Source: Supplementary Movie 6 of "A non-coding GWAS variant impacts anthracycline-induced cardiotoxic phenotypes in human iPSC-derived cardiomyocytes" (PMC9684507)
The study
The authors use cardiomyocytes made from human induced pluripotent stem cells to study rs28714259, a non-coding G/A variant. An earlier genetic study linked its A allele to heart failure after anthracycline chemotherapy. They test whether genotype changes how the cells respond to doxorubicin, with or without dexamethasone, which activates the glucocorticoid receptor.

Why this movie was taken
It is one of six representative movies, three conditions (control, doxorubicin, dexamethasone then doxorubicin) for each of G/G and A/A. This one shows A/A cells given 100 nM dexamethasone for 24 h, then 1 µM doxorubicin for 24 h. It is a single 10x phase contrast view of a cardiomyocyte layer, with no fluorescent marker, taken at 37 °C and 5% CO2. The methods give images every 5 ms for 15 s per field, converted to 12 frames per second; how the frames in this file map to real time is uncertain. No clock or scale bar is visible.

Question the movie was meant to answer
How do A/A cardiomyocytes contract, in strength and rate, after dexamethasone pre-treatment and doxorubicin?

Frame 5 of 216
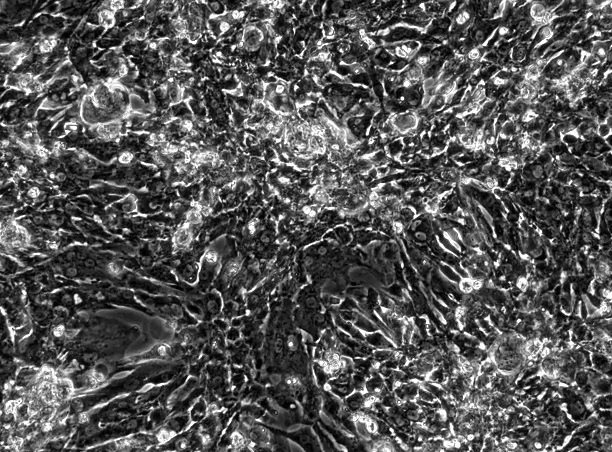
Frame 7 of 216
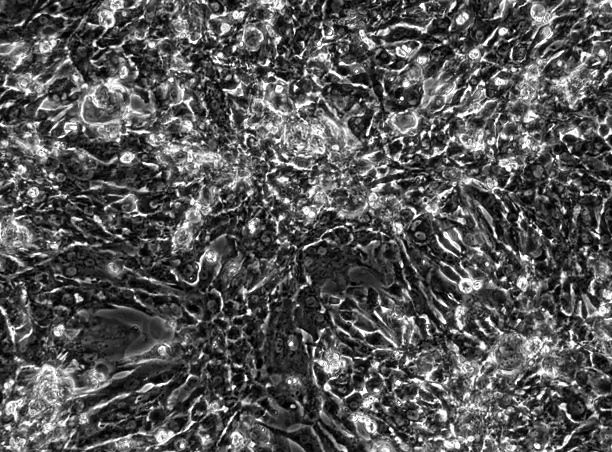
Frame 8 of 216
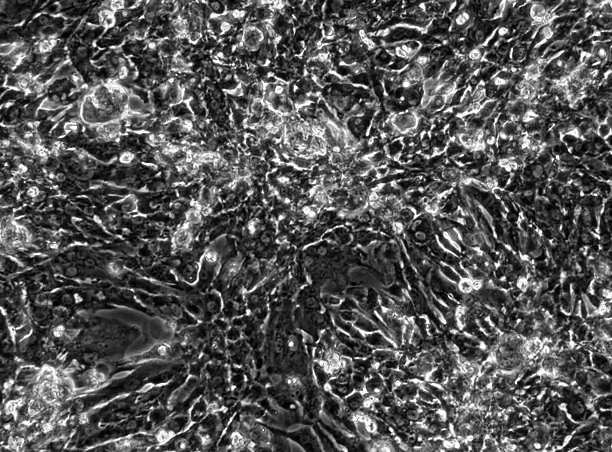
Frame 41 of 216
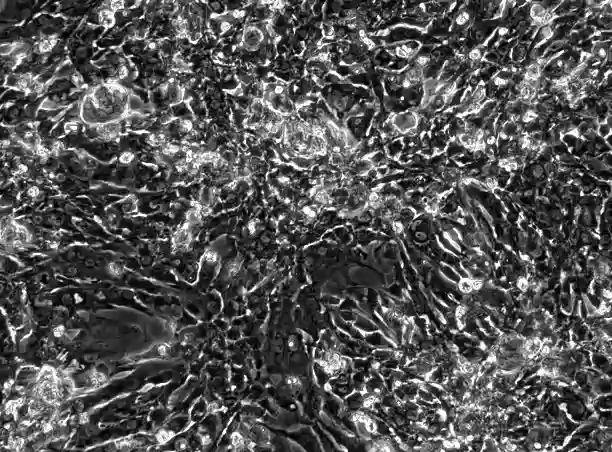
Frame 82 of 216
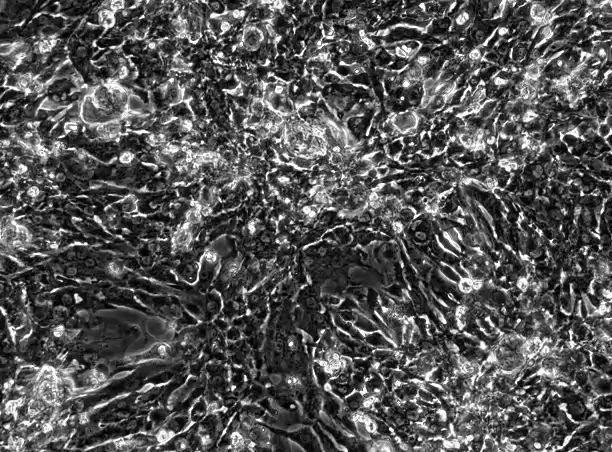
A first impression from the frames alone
Every beat is a two-step tug: cells go toward the round mound, then past rest toward the granular mound. The frames show the rounded cell and granular clump pulled first to one side and about two frames later to the other, in the same order in all 26 full beats. Established knowledge: in comparable monolayers conduction takes milliseconds over such distances, so uniform muscle should shorten almost together. Inference: two coupled groups may have different twitch time courses, with the slower group stretching the faster one late in each beat. Such stretch of relaxing muscle could matter for calcium handling. Late local activation or a passive rebound of the stretched side remains possible.

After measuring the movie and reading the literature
Heart-cell patches pulled both ways each beat
In all 26 full beats, a patch of this heart-cell sheet is pulled one way and then past its resting place the other way; this is real, but similar patches appear in all six movies of the paper, untreated cells included, and regional two-phase motion is already published for such sheets on hard surfaces.

The tests that would settle the cause, voltage or calcium imaging, full-rate strain and a soft substrate, cannot be run on these files. What follows separates what is seen from what is inferred.

Seen. The rounded cell beside the granular clump moves 0.6 px toward the round mound and then 0.7 px past rest the other way in 26 of 26 full beats; the clump does so in 26 of 26, its right end in 25 of 26, and a smooth dark patch in 0 of 26. A known 1 px shift is recovered as 0.99 px and the field as a whole barely moves. The tissue left of the band shortens early and has relaxed late in 26 of 26 beats. The tissue right of it is stretched early and shorter than rest late in 26 of 26. After the return there is no second swing in 0 of 26.

The effect is wider than the first reader thought: 207 of 802 moving blocks reverse by more than half their amplitude, in many patches. It is present in all six movies, including both untreated controls (39 of 773 blocks in G/G, 150 of 996 in A/A), so doxorubicin, dexamethasone and the A allele are not required for it. With one field per condition, differences between conditions mean little.

Inferred. The best explanation is that neighbouring groups of unequal strength and time course pull on one another. Motion starts early in 544 of 666 moving blocks, and reversal follows later across the field. Measurements against this reading: 67 of 666 blocks start late, and in the small gap that makes the late pull only 2 of 6 start early and 3 of 6 late by one threshold, against 4 early and 1 late by another. Early motion can also be passive. Local late activation therefore stays open at about 0.2, and I lowered the main explanation to 0.7. The claim that the two mounds are the two groups is not supported: the mound-side segment shows the stretch-then-shorten pattern in 1 of 26 beats.

The source paper plots unsigned contraction magnitude (Fig. 3g), and its text, Methods and the supplements I read do not mention regional reversal.

The nearest paper I opened, PMC9299844, reports patchy multiphasic contraction in such monolayers on glass or plastic despite identical action potentials, lost on hydrogel or after detachment, with a model in which neighbours stretch one another. PMC7511828 is related. What is left as new is only the signed displacement and segment length per beat in this data set. It is an ordinary finding, useful mainly as a caution about averaged contraction traces.

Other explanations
1) Locally late activation of the gap muscle next to the granular mound: 0.2 (raised from 0.1). For: 9 of 38 blocks in the gap and mound start late, 3 of 6 in the gap itself, and the gap is being stretched before it shortens (26/26), as late-activated muscle would be. Against: 1 of 38 late by the fixed threshold; reversal occurs in patches across the whole field. Needs voltage or calcium imaging. 2) Passive rebound or ringing: 0.07. Against: right segment goes 0.78 px below rest and the band holds there; 0/26 beats swing back. A slow overdamped recoil driven by active tissue outside the two segments is not excluded. 3) Artefact: below 0.02; two tracking methods, still patch 0/26, negligible field shift. 4) The two mounds as the two groups: not supported; the mound-side segment (gap to granular mound) shortens only slightly, -0.16 early and -0.24 px late, and stays short in both phases, with stretch-then-shortening in 1/26 beats.

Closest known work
Nearest, opened at passages: PMC9299844, J Physiol 2021. Same: hiPSC-CM monolayers on glass or plastic show patchy multiphasic contraction despite identical action potentials; absent on hydrogel or after detachment; a model gives shortening in some cells and stretch of neighbours, then yielding. Differs: the passages read describe MUSCLEMOTION peak counts rather than signed displacement. Left as new here: only the signed, per-beat segment lengths in this data set. The culture surface in the present movies was not confirmed. PMC7511828, opened at passages: mechanical start does not follow electrical order and a central region may be passively stretched; differs in using pacing and motion vectors, with no per-patch reversal in the passages read. PMC5805275 (MUSCLEMOTION) seen only in search results.

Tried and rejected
Stage shake; tracking error; ringing with a later swing (0/26); dependence on rest-frame choice; effect confined to the two mounds; effect limited to drug or A/A (present in 6 of 6 movies). Withdrawn from my first version: that near-simultaneous motion onset argues strongly against late activation; it does not hold for the gap muscle. Five literature searches.

